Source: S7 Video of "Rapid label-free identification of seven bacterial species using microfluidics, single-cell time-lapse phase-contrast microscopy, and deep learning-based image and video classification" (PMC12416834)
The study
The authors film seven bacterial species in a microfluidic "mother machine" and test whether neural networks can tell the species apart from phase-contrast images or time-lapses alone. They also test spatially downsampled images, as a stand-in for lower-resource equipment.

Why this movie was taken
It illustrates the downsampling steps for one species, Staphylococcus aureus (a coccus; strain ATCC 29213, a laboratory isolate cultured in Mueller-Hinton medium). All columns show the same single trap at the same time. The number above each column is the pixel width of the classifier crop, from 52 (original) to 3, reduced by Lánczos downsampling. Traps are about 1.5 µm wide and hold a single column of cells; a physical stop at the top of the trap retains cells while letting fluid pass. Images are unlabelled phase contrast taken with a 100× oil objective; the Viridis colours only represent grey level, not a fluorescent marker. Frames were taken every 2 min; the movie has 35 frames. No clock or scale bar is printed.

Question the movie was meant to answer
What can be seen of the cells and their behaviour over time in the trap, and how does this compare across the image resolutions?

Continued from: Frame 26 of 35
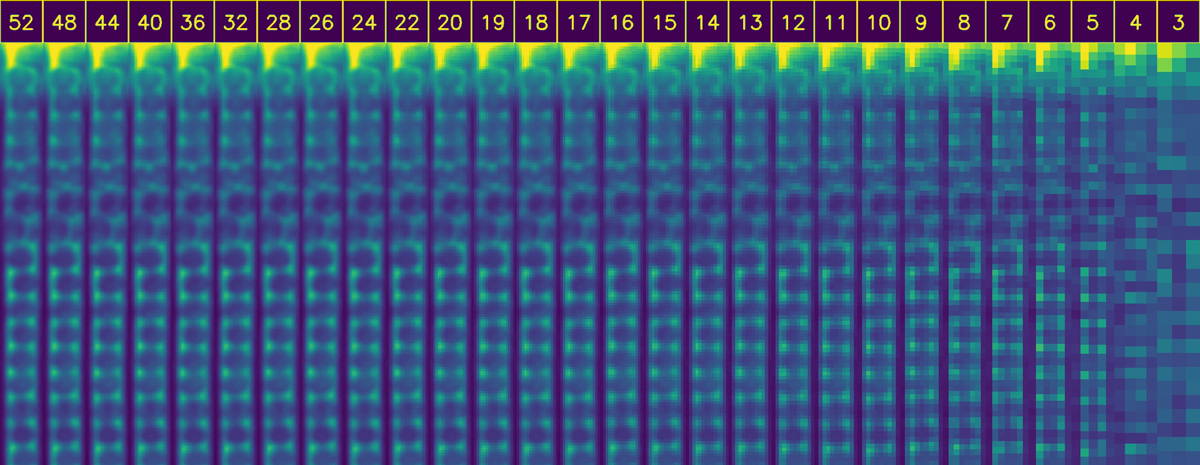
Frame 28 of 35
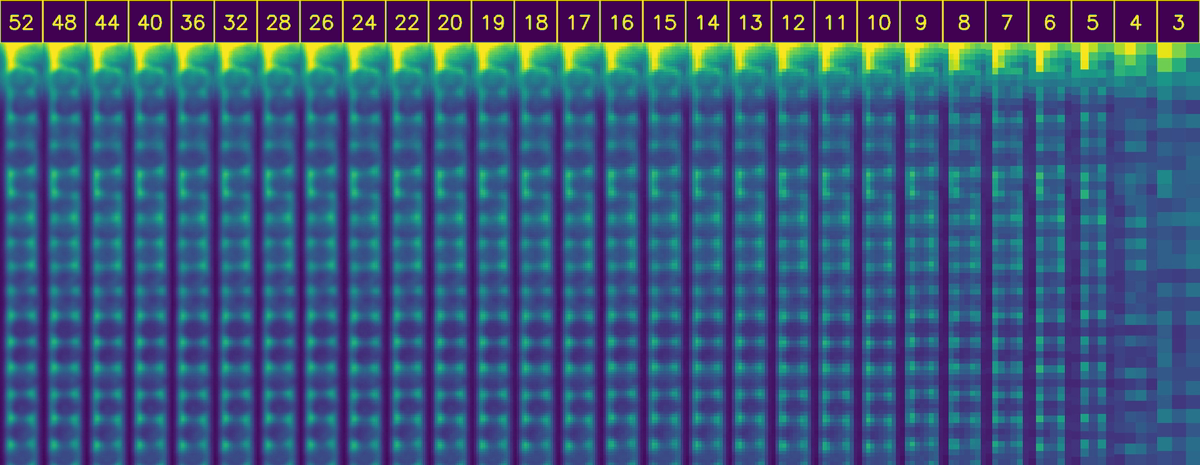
Three crowded cocci in the stop half have most likely opened almost together, the largest event so far. The first step brings only slow creep. In the second, the three contacts nearest the stop shift by 0.2 µm or less, while the irregular stretch beyond them, which held three bodies including the last dark, round coccus, becomes six paler units about one coccus long with paired notches. That stretch lengthens by about two-thirds.

The open half moves outward as a block by about 2.5 µm, close to three cocci. Its spacing is too regular to fix that distance, but its sequence of darker and paler cells is recognisable after the move. A gain of three units is what three divisions would give.

Unlike earlier splits, the contacts appear at once, as expected if the cells had already separated or creased while lying tilted and sideways, and then swung into single file. One opening may have released its jammed neighbours. So the splits need not all fall in these 2 minutes, and realignment supplied part of the push. One short unit still has medium along one wall, suggesting residual tilt.

At 5–7 pixels the ladder replaces the irregular patch; at 3 the pattern changes but its cause is unreadable.

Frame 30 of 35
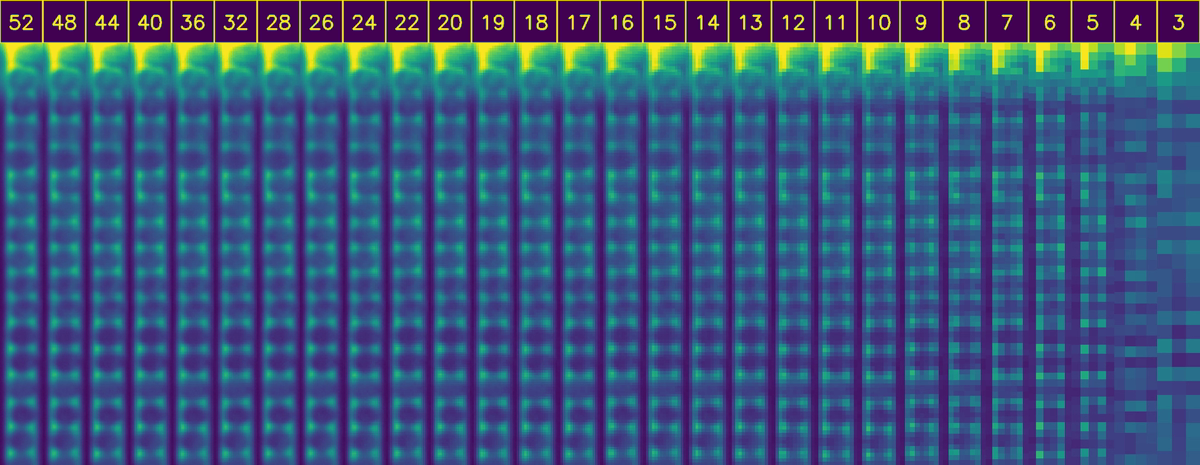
The file is back in its slow phase: the cocci gain a little length everywhere and none visibly splits. Contacts beside the stop stay almost still, while displacement builds gradually to about 0.3 µm at the outermost visible cells, roughly two-thirds of it in the first step. That gradient fits small gains by many cells, probably turgor-stretched wall growth, rather than one local push. Such creep, only about 2% in 4 minutes, would take roughly two hours to double the file. The abrupt separations have therefore supplied much of its lengthening, although growth in width is not measured here.

The short unit with medium along one wall lengthens by about 6%, more than its neighbours, and its notches become more distinct, so it is probably swinging into line while growing. The other contacts formed in the last snap persist, as expected of settled cells.

At 3 pixels the bands rearrange despite this tiny movement, because each coccus spans fewer than two pixels; pattern changes there are not reliable signs of division.

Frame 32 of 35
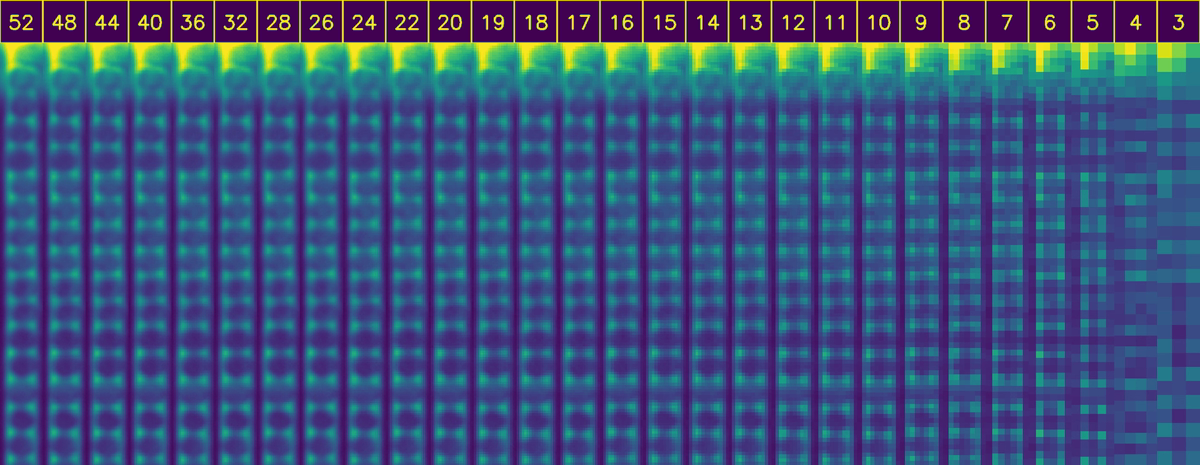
The cocci remain in the slow phase, lengthening a little all along the file with no visible split. Contacts near the stop advance less than a tenth of a micrometre, while the outermost visible cells creep roughly 0.2 µm, again mostly in the first step. This extends the gradient expected of growth shared among many cells, but at little more than 1% in 4 minutes it is near the measurement limit.

Close to the stop, one coccus changes state without lengthening: it turns from pale to dark and round in the last step, and the faint contact between it and its dark outer neighbour sharpens. It keeps its length and pushes nothing. Probably it has rounded up or turned level, so more cytoplasm lies in the light path and medium enters the crease; this is not a new division. It now resembles the dark, compact cocci that opened earlier. Other recently formed contacts persist, supporting their reading as boundaries between settled cells.

At 5–7 pixels the ladder of contacts persists, though its rungs brighten and fade as they cross pixel edges; at 3 the bands rearrange again without any division.

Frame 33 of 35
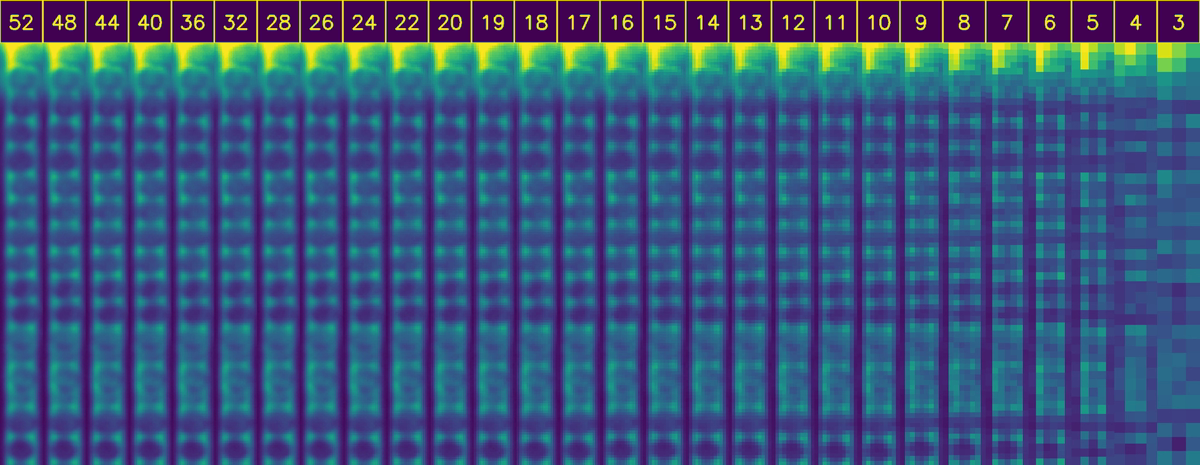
Two neighbouring cocci in the open half have probably split almost together, ending the slow phase. Contacts from the stop up to this pair move less than a tenth of a micrometre. The stop-side cell then lengthens by about 40% and its neighbour by just over half, together pushing everything beyond outward by about one coccus, roughly 1 µm. A dark, round cell beyond them rides along intact, so the displacement is real despite the even spacing.

Both cells were dark and compact and are now pale, with medium along the wall, like earlier units read as sisters hinging apart. No full contact crosses either yet. Near-synchrony would suit sisters, and if they descend from the earlier splits this begins a second round, but their ancestry is not established. Two dark cocci just stop-side remain unopened.

At 5–8 pixels a pale block interrupts the ladder; at 3 a paler patch appears, but its cause is unreadable.

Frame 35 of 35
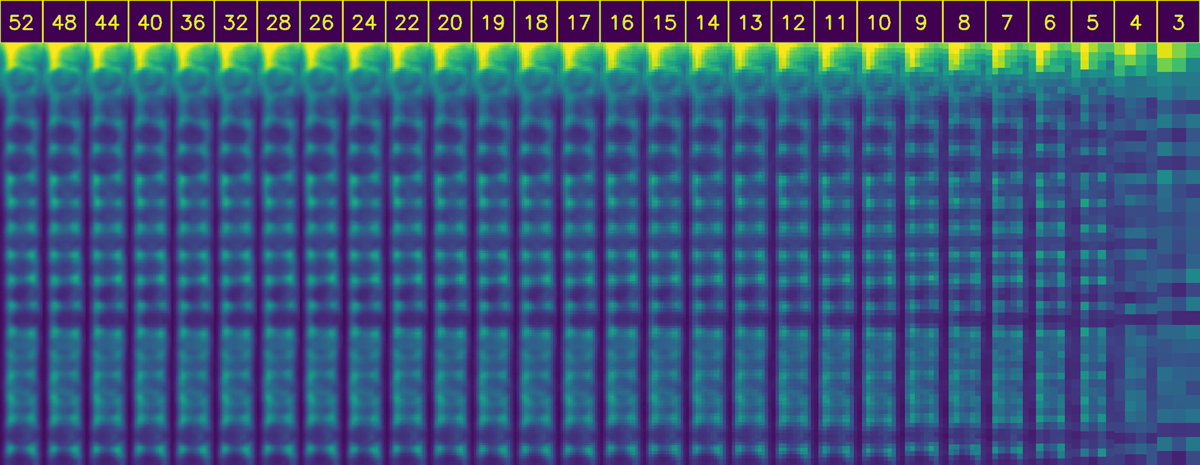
The pair that opened together is settling rather than splitting again. Both units stretch by a further 7–9% and stay pale, with faint notches starting to show midway along each. Earlier units creased in the same way before forming contacts, so division is now favoured over rolling. The dark neighbours on either side remain unopened, so timing along the file is still staggered.

Displacement builds gradually from almost nothing near the stop to roughly half a micrometre at the outermost visible cells, mostly in the first step. About half of it comes from the pair's further opening, and growth shared among the cells stop-side of the pair explains the rest.

Close to the stop, one sharp contact blurs and the coccus beside it turns paler in the last step, yet the next contacts hold still. That cell probably tilted or opened across the trap or in depth. Without a push, I would not count a division, and the movie ends too soon to tell.

At 5–6 pixels the pale block gains hints of new rungs. At 3, slow creep again rearranges the bands.

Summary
*Staphylococcus aureus* grew in a file blocked at the stop, so cells that lengthened pushed their neighbours toward the open end. About five cocci crept outward slowly until, at 6 min, the file suddenly held about twelve. Growth cannot explain that jump, so flow or pressure probably carried cells in, perhaps as a cluster.

From 10 to 40 min, single cocci or neighbouring pairs lengthened abruptly, mostly by 30–50%, and turned pale. Contacts on their stop side moved little while cells beyond moved outward. I read these as divisions: turgor probably snaps daughters apart once the wall over a finished septum gives way. Notches appeared midway along several units afterwards and became contacts by about 50 min.

At 54 min three crowded, tilted bodies in the stop half became six units in single file and pushed the rest outward by about 2.5 µm, the largest event after loading. Slow, shared growth followed until 64 min, when two neighbouring dark cocci opened almost together and then began to crease. Lengthening was thus mostly stepwise, on top of slow creep, with little file-wide synchrony.

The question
The movie answers partly. At high resolution one sees single-file packing, loading (frame 4), abrupt probable divisions (frames 6, 13, 15, 17, 19, 21, 28, 33), delayed creasing (frames 21–26) and slow growth (frames 21–26, 30–32). Septa and ancestry stay unseen, and cell counts are uncertain.

Individual cocci and tilt remain readable down to roughly 10 pixels. At 5–8, ladders of contacts and pale blocks still betray some events. At 3–4, occupancy survives while the free end is visible, but the source of a push does not; at 3, slow creep rearranges the bands without division (frames 30, 35). One trap of one species cannot show whether classifiers can separate species.

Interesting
1. Cocci lengthen abruptly and crease only later. In other work, splitting takes under 2 ms and adds no significant volume (PMC4557339), so the sudden step is probably reshaping and hinging, with rounding up afterwards. I am fairly confident of the sequence, moderately of the cause. Millisecond imaging with a fluorescent wall label, in wild type and mutants lacking wall hydrolases such as Atl or Sle1, would test it.

2. Neighbours sometimes open together or within about 4 minutes (28, 36–40, 54 and 64 min), while others wait. Sisters may inherit similar cycle timing, or one opening may trigger the next or release jammed neighbours, which the 54-min event suggests. Confidence is low: few events, no ancestry. Lineage tracking with labelled FtsZ in many traps, comparing sisters with unrelated neighbours, would separate these.

3. Probable daughters usually end up in single file, although each *S. aureus* division plane is perpendicular to the previous one (PMC7427965). The narrow trap may rotate cells into line, as the tilted stretch did at 54 min, or bias the planes themselves. In tapered nanochannels cells divided with Z-rings in all orientations (PMC13170230), which favours rotation. Alignment is clear, its cause uncertain. Three-dimensional septum imaging in traps of different widths could distinguish them.

